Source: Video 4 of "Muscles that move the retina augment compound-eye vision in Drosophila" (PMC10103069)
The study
The authors examine whether and how Drosophila can move the retina beneath the fixed lenses of the compound eye, using anatomy, optical tracking, electrophysiology and behaviour.

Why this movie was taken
It is a check of the tracking method. One fly eye is imaged simultaneously in two ways. Left circle: the deep pseudopupil, an enlarged virtual image of photoreceptors formed at the centre of curvature of the eye, seen with an air lens aimed at a lower region of the eye. Right circle ('retina'): photoreceptor tips at the very top of the same eye, seen with a water-immersion objective. Magenta and green dots mark the tracked positions. Below are the matching position traces (magenta, scale bar 2 deg; green, scale bar 0.5 microns; time bar 5 s). The traces differ between first and last frames while the grey vertical line stays put; it presumably marks the current time. Genotype, any stimulus, frame interval and playback speed are not given.

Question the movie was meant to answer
How do the positions of the deep pseudopupil and of the photoreceptor tips behave over time, and how do the two signals compare?

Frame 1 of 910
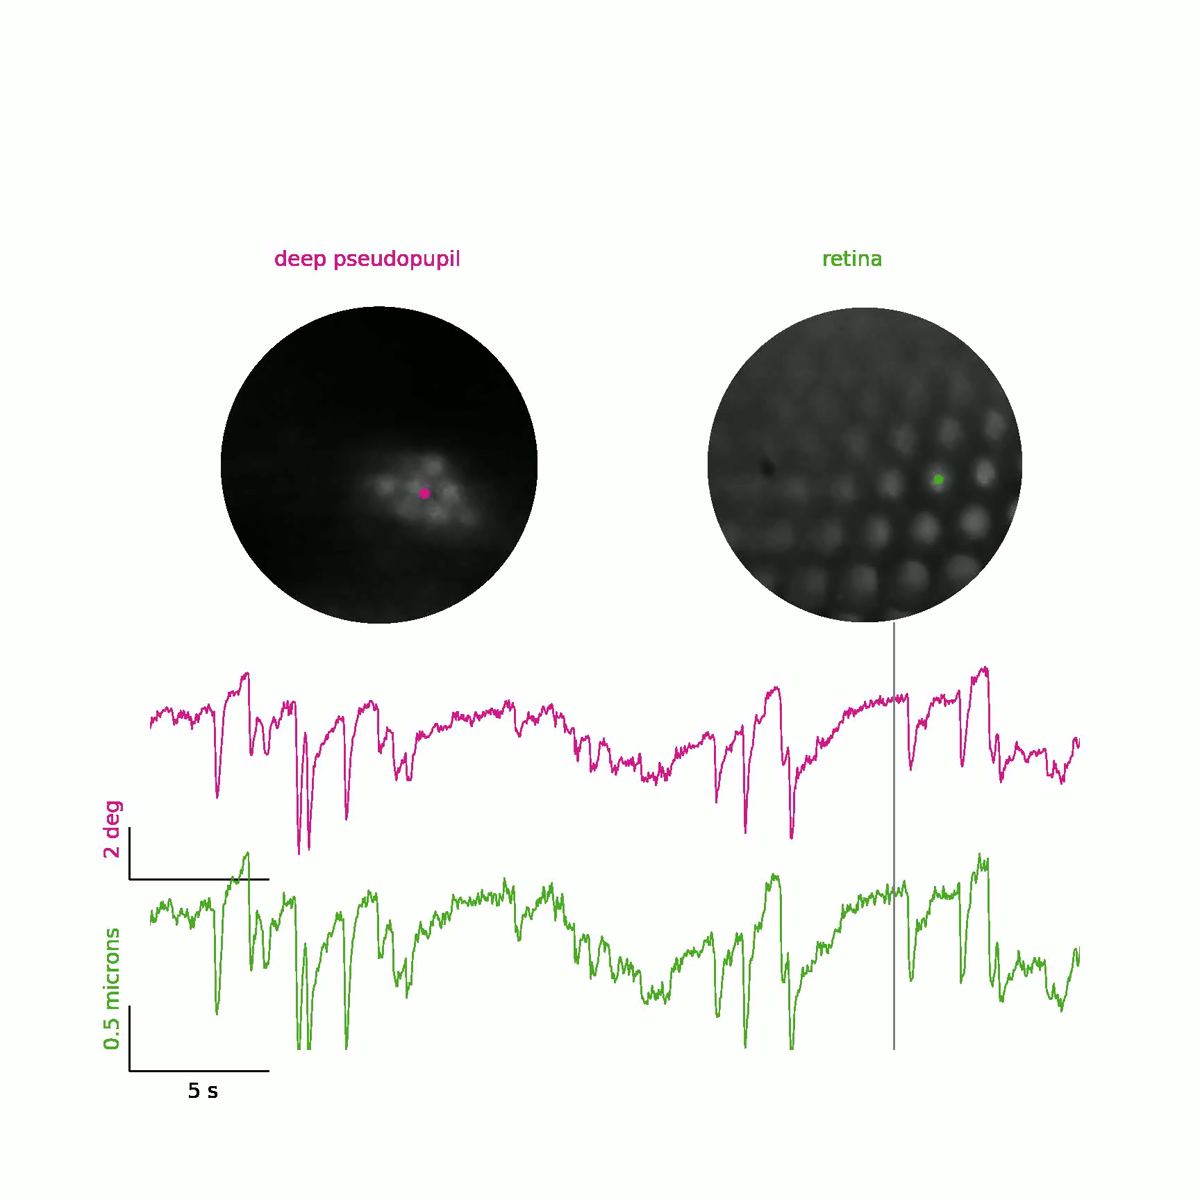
The fly's compound eye is an array of ommatidia, each with a lens fixed in the cuticle above a cluster of photoreceptors. Their light-sensing rhabdomeres have tips near the lens's focal plane, so sliding the tips sideways should turn each receptor's line of sight without moving the head. Each Drosophila eye is known to have a pair of intraocular muscles that would move the whole retina (PMC8944591), the likely motor; none are visible here. Photoreceptors can also contract by themselves when the light changes, but only in the ommatidia that see it (PMC8944591).

The experiment asks whether the deep pseudopupil faithfully reports retinal movement. The pseudopupil superimposes virtual images of rhabdomeres from many neighbouring ommatidia, here a patchy cluster of bright spots, while the water-immersion view resolves individual ommatidia at the top of the same eye as regularly spaced spots. Agreement between these separate regions would suggest that the retina moves as a coherent sheet.

If the vertical line marks the present, the retina is now almost steady. The plotted record shows a large, fast deflection nearly 4 s earlier, then a slow return to this plateau, perhaps as muscle tension relaxed against elastic tissue. Both traces share those events and the slower drift, although the deepest photoreceptor-tip troughs are cut off by the plot, so their full size cannot be compared. One still frame shows no motion directly, and the trigger is unknown.

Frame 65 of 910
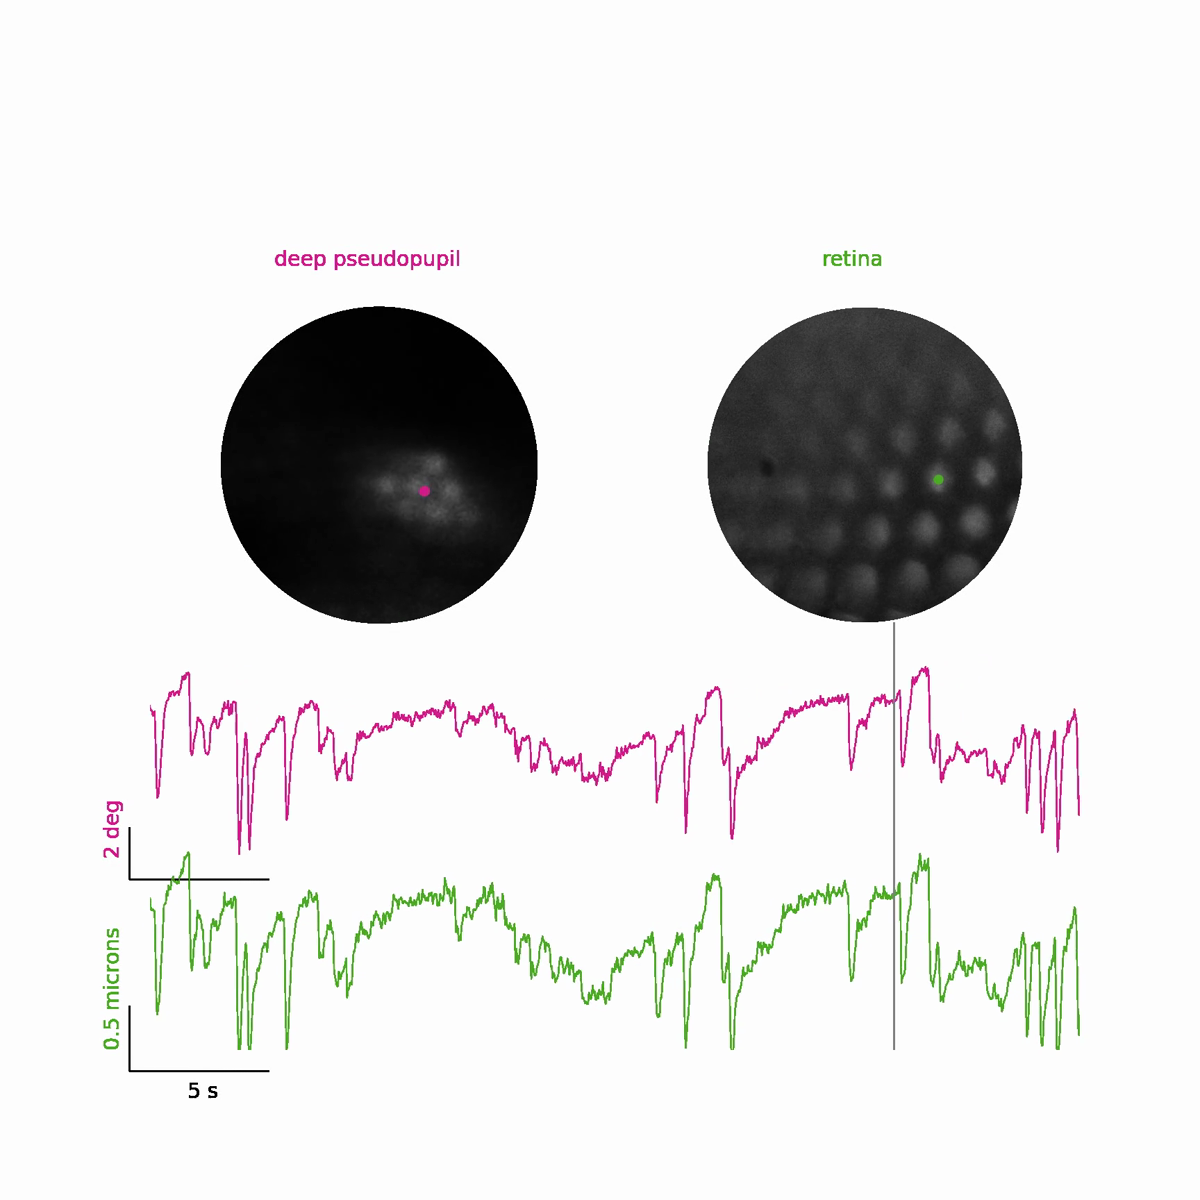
The retina made one quick excursion and came back, possibly a brief muscle pull released against elastic tissue. The deep pseudopupil jumped sideways just as the recorded dip crossed the vertical line, supporting the reading that the line marks the present. The traces show a drop in roughly 0.1-0.2 s, then a return in steps over about 0.8 s to nearly the starting position.

The pseudopupil trace moved by nearly 3 degrees while the photoreceptor tips moved by about 0.75 microns, with matching onset and recovery. That is a small fraction of the spacing between ommatidia, so the lattice barely appears to shift. Agreement between two regions of one eye favours coherent retinal movement, although these frames alone do not exclude motion of the whole head.

Two other causes could look similar. In larger flies the retinal muscles fire continuously and brief drops in that firing accompany retinal scanning (PMC4126468), so a flick may be a release of tension. Light-triggered photoreceptor contractions in Drosophila also shift the tips by 1-1.5 microns, or about 3-4.5 degrees (PMC8894348), but neither view shows a flash before the dip.

This recovery was much faster than the earlier slow return, so passive relaxation with a single time constant is unlikely to explain both; ongoing tone may also vary.

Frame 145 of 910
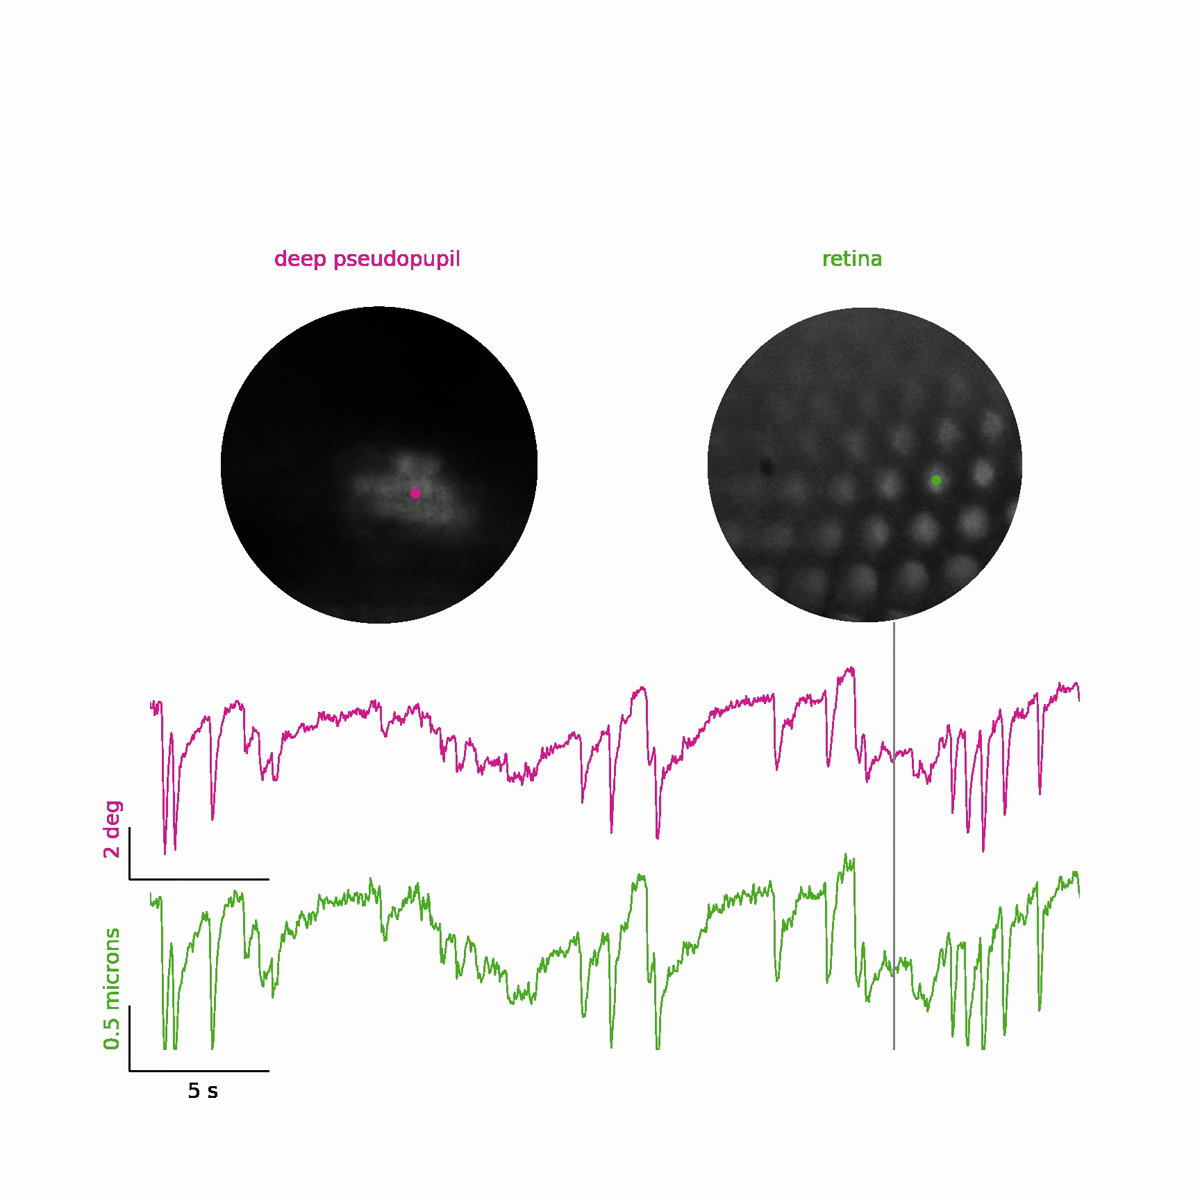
The retina has moved to a new resting position and is holding it, instead of springing back as it did before. It first made another brief excursion of about 2.6 degrees (0.7 microns at the tips) and recovered, overshooting its old plateau by about 1 degree. It then swung back about 4 degrees in two quick steps within roughly half a second, and settled some 2 degrees from where it began. It has stayed there for about 1 s, and both tracked points now sit slightly displaced.

A sustained offset suggests a change in steady muscle tone, probably a shifted balance between opposing pulls, whereas a twitch followed by elastic recoil would have returned to baseline. This supports the earlier suspicion that tone varies.

The dip, the step and the held offset all give nearly the same ratio, about 3.8 degrees per micron. The pseudopupil therefore reports tip displacement almost linearly for both fast and sustained movements, as expected if the two eye regions move together.

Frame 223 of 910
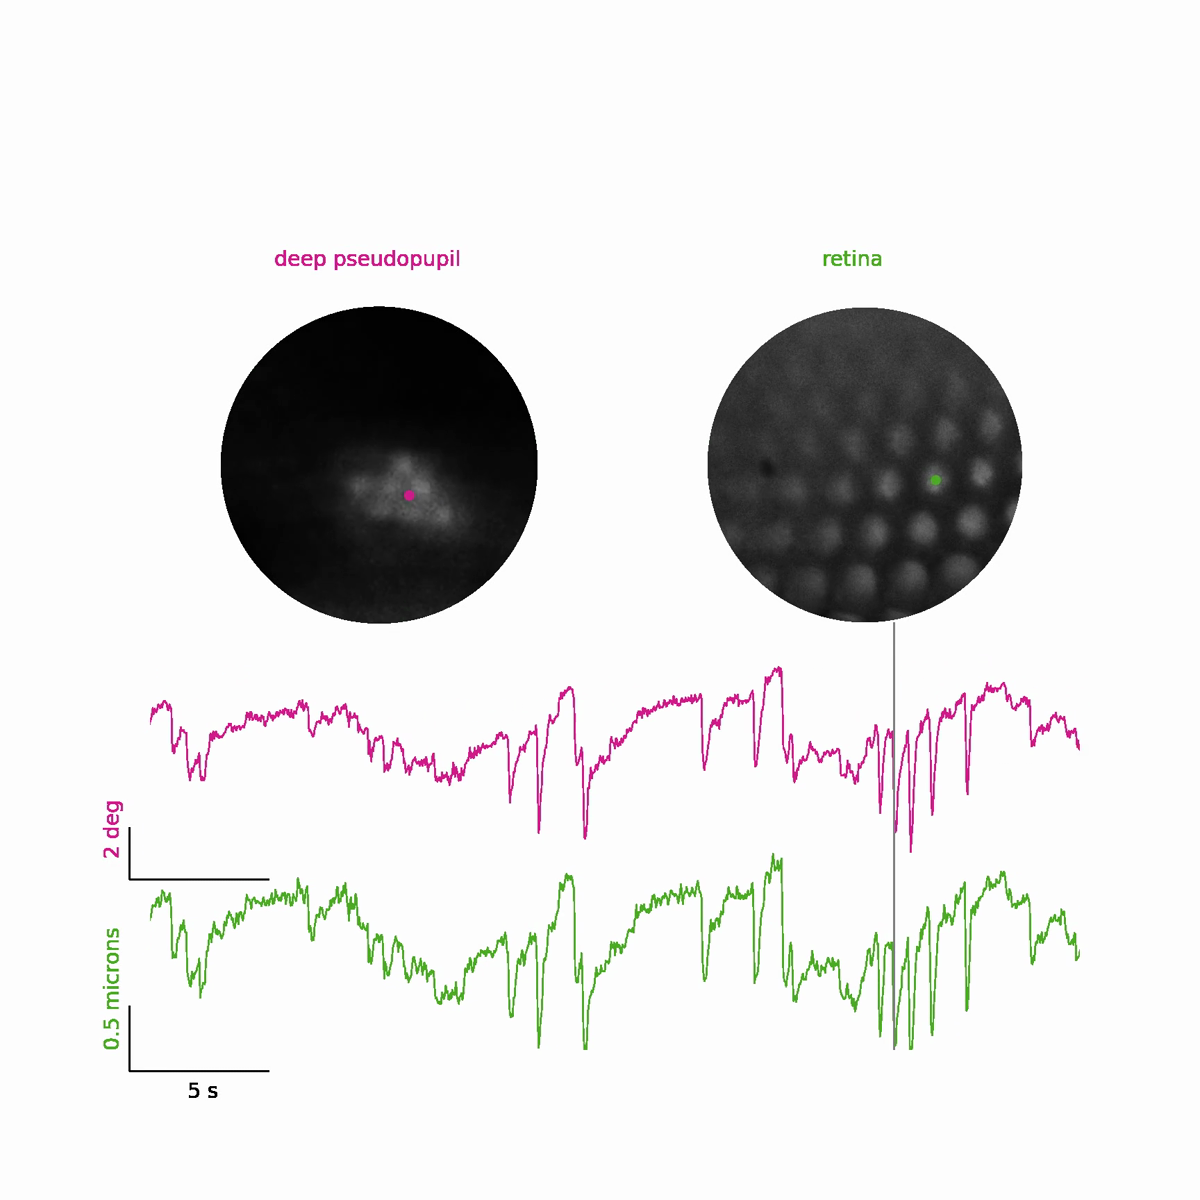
The retina has given up its held offset and begun a burst of quick flicks. It first sagged another 1 degree or so, then climbed about 2 degrees in uneven steps over roughly 0.8 s, so the offset was a temporary setting of tone, not a fixed new rest position. From there it flicked about 3.4 degrees in the same direction as the earlier dips and recovered within about 0.3 s. Half a second after that first flick it has moved again, by about 3.9 degrees, with the pseudopupil displaced and the tips following.

Closely spaced, one-directional flicks with fast recovery suggest repeated bursts of activity in the same muscle, probably superimposed on slower tone changes; repeated brief releases of a steady pull would look the same. Their trigger remains unknown.

Timing still matches between the two eye regions, but these flicks, which start from an already displaced position, give about 4.3 and then 5 degrees per micron, against 3.8 before. The current tip trough stops just short of the plot's limit, so this difference is not caused by cut-off: for the deepest positions the tips seem to move less per degree.

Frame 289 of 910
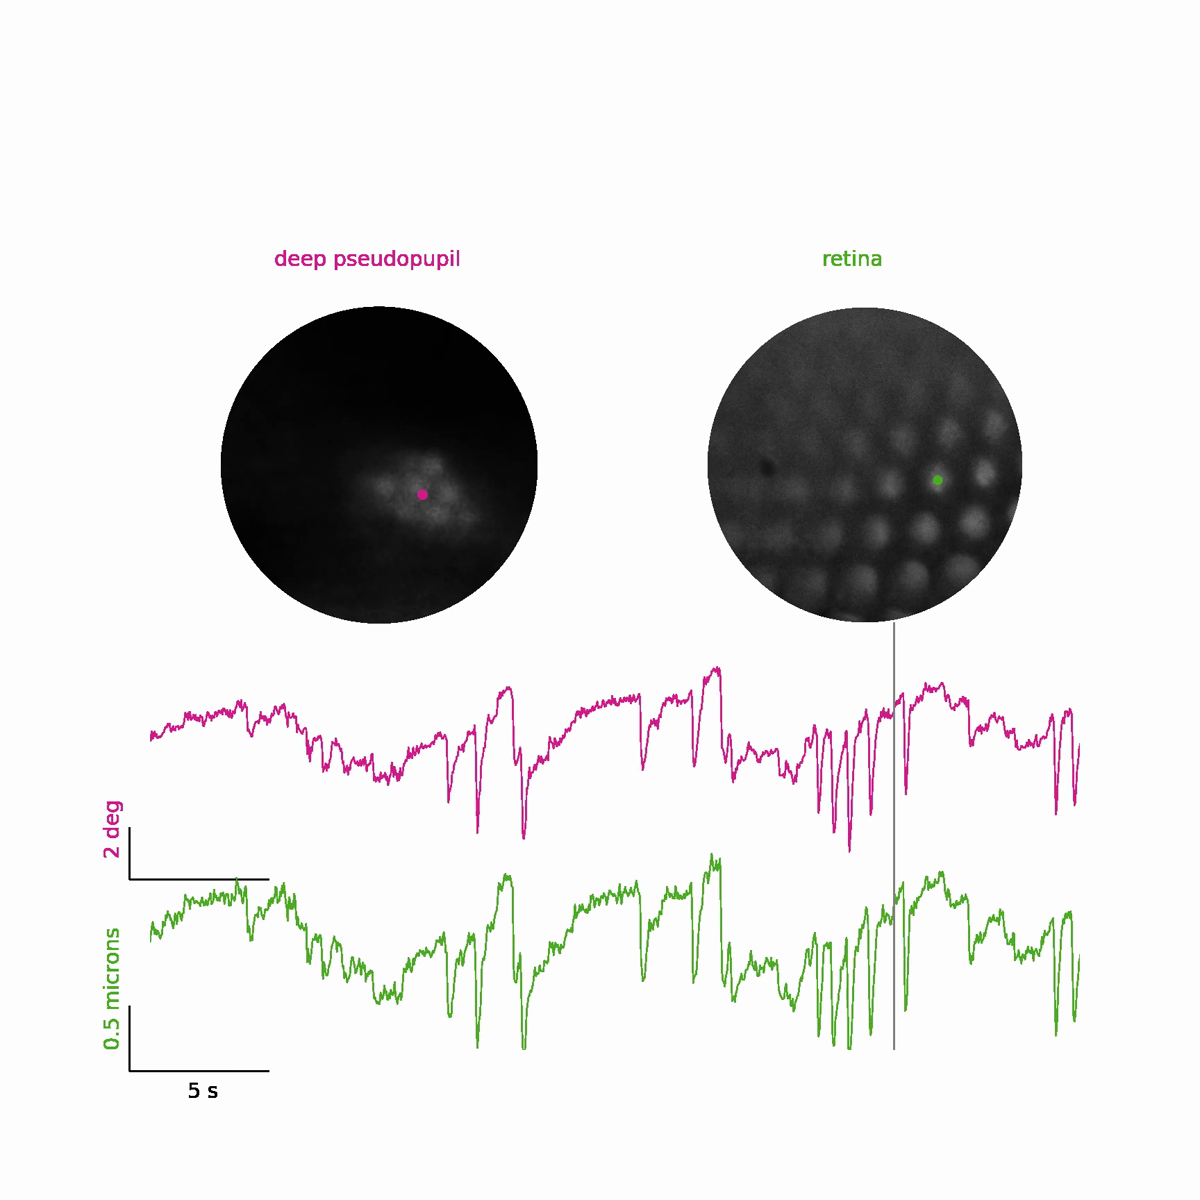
The retina finished a run of quick flicks, and its resting position crept the other way. After the flick under way in the last note (about 4 degrees), it made two more, of roughly 4.8 and 4 degrees, each largely recovered within about 0.3 to 0.4 s. The intervals lengthened from about 0.5 to 0.8 s, and it has now gone over 0.8 s without another, with both tracked points displaced back from their trough positions.

Between flicks the retina returned to progressively more recovered positions, a net climb of about 1 degree. This fits brief muscle activity riding on slowly changing tone, probably through separate drives or opposing muscles, though one muscle slowly relaxing could look similar.

The last flick started from a more recovered position and moved the tips about 1 micron without reaching the plot's limit, giving about 4.1 degrees per micron, back near the earlier value. Shared timing again favours a coherently moving retina; head motion remains unexcluded.

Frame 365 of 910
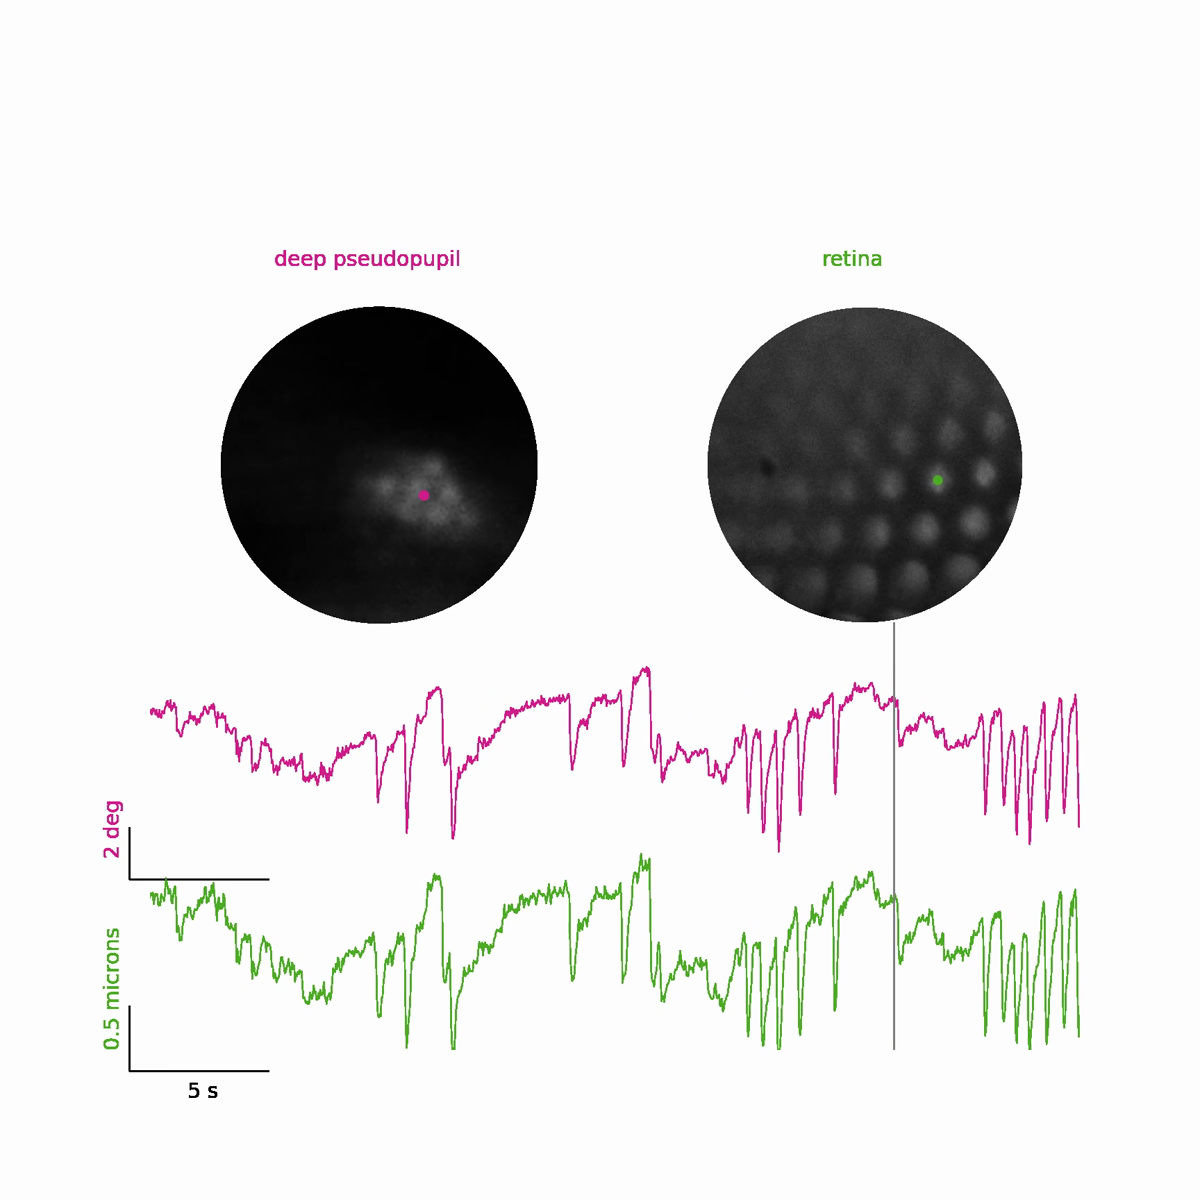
The retina added one more brief flick to its series, then drifted to its most recovered position since the burst began, so I was too quick to call the burst finished. The pseudopupil and tips first edged upward on the traces. They then flicked about 3.9 degrees (0.97 microns) in the usual direction, with the pseudopupil visibly displaced, and mostly recovered within about 0.3 s.

This flick came about 1.3 s after the last, extending intervals of roughly 0.55, 0.55 and 0.8 s, as if the drive to the presumed muscle were waning. Recovery then slowed: the retina climbed another 0.9 degrees or so over about 1 s, peaked, sagged by a similar amount within about 0.4 s, and has edged back slightly since. A fast recoil followed by a slow creep could reflect viscoelastic tissue, but the reversal suggests that tone is also changing.

The tips followed both phases, and the flick's ratio of about 4 degrees per micron fits the earlier range, so the pseudopupil tracks slow drift as well as quick flicks.

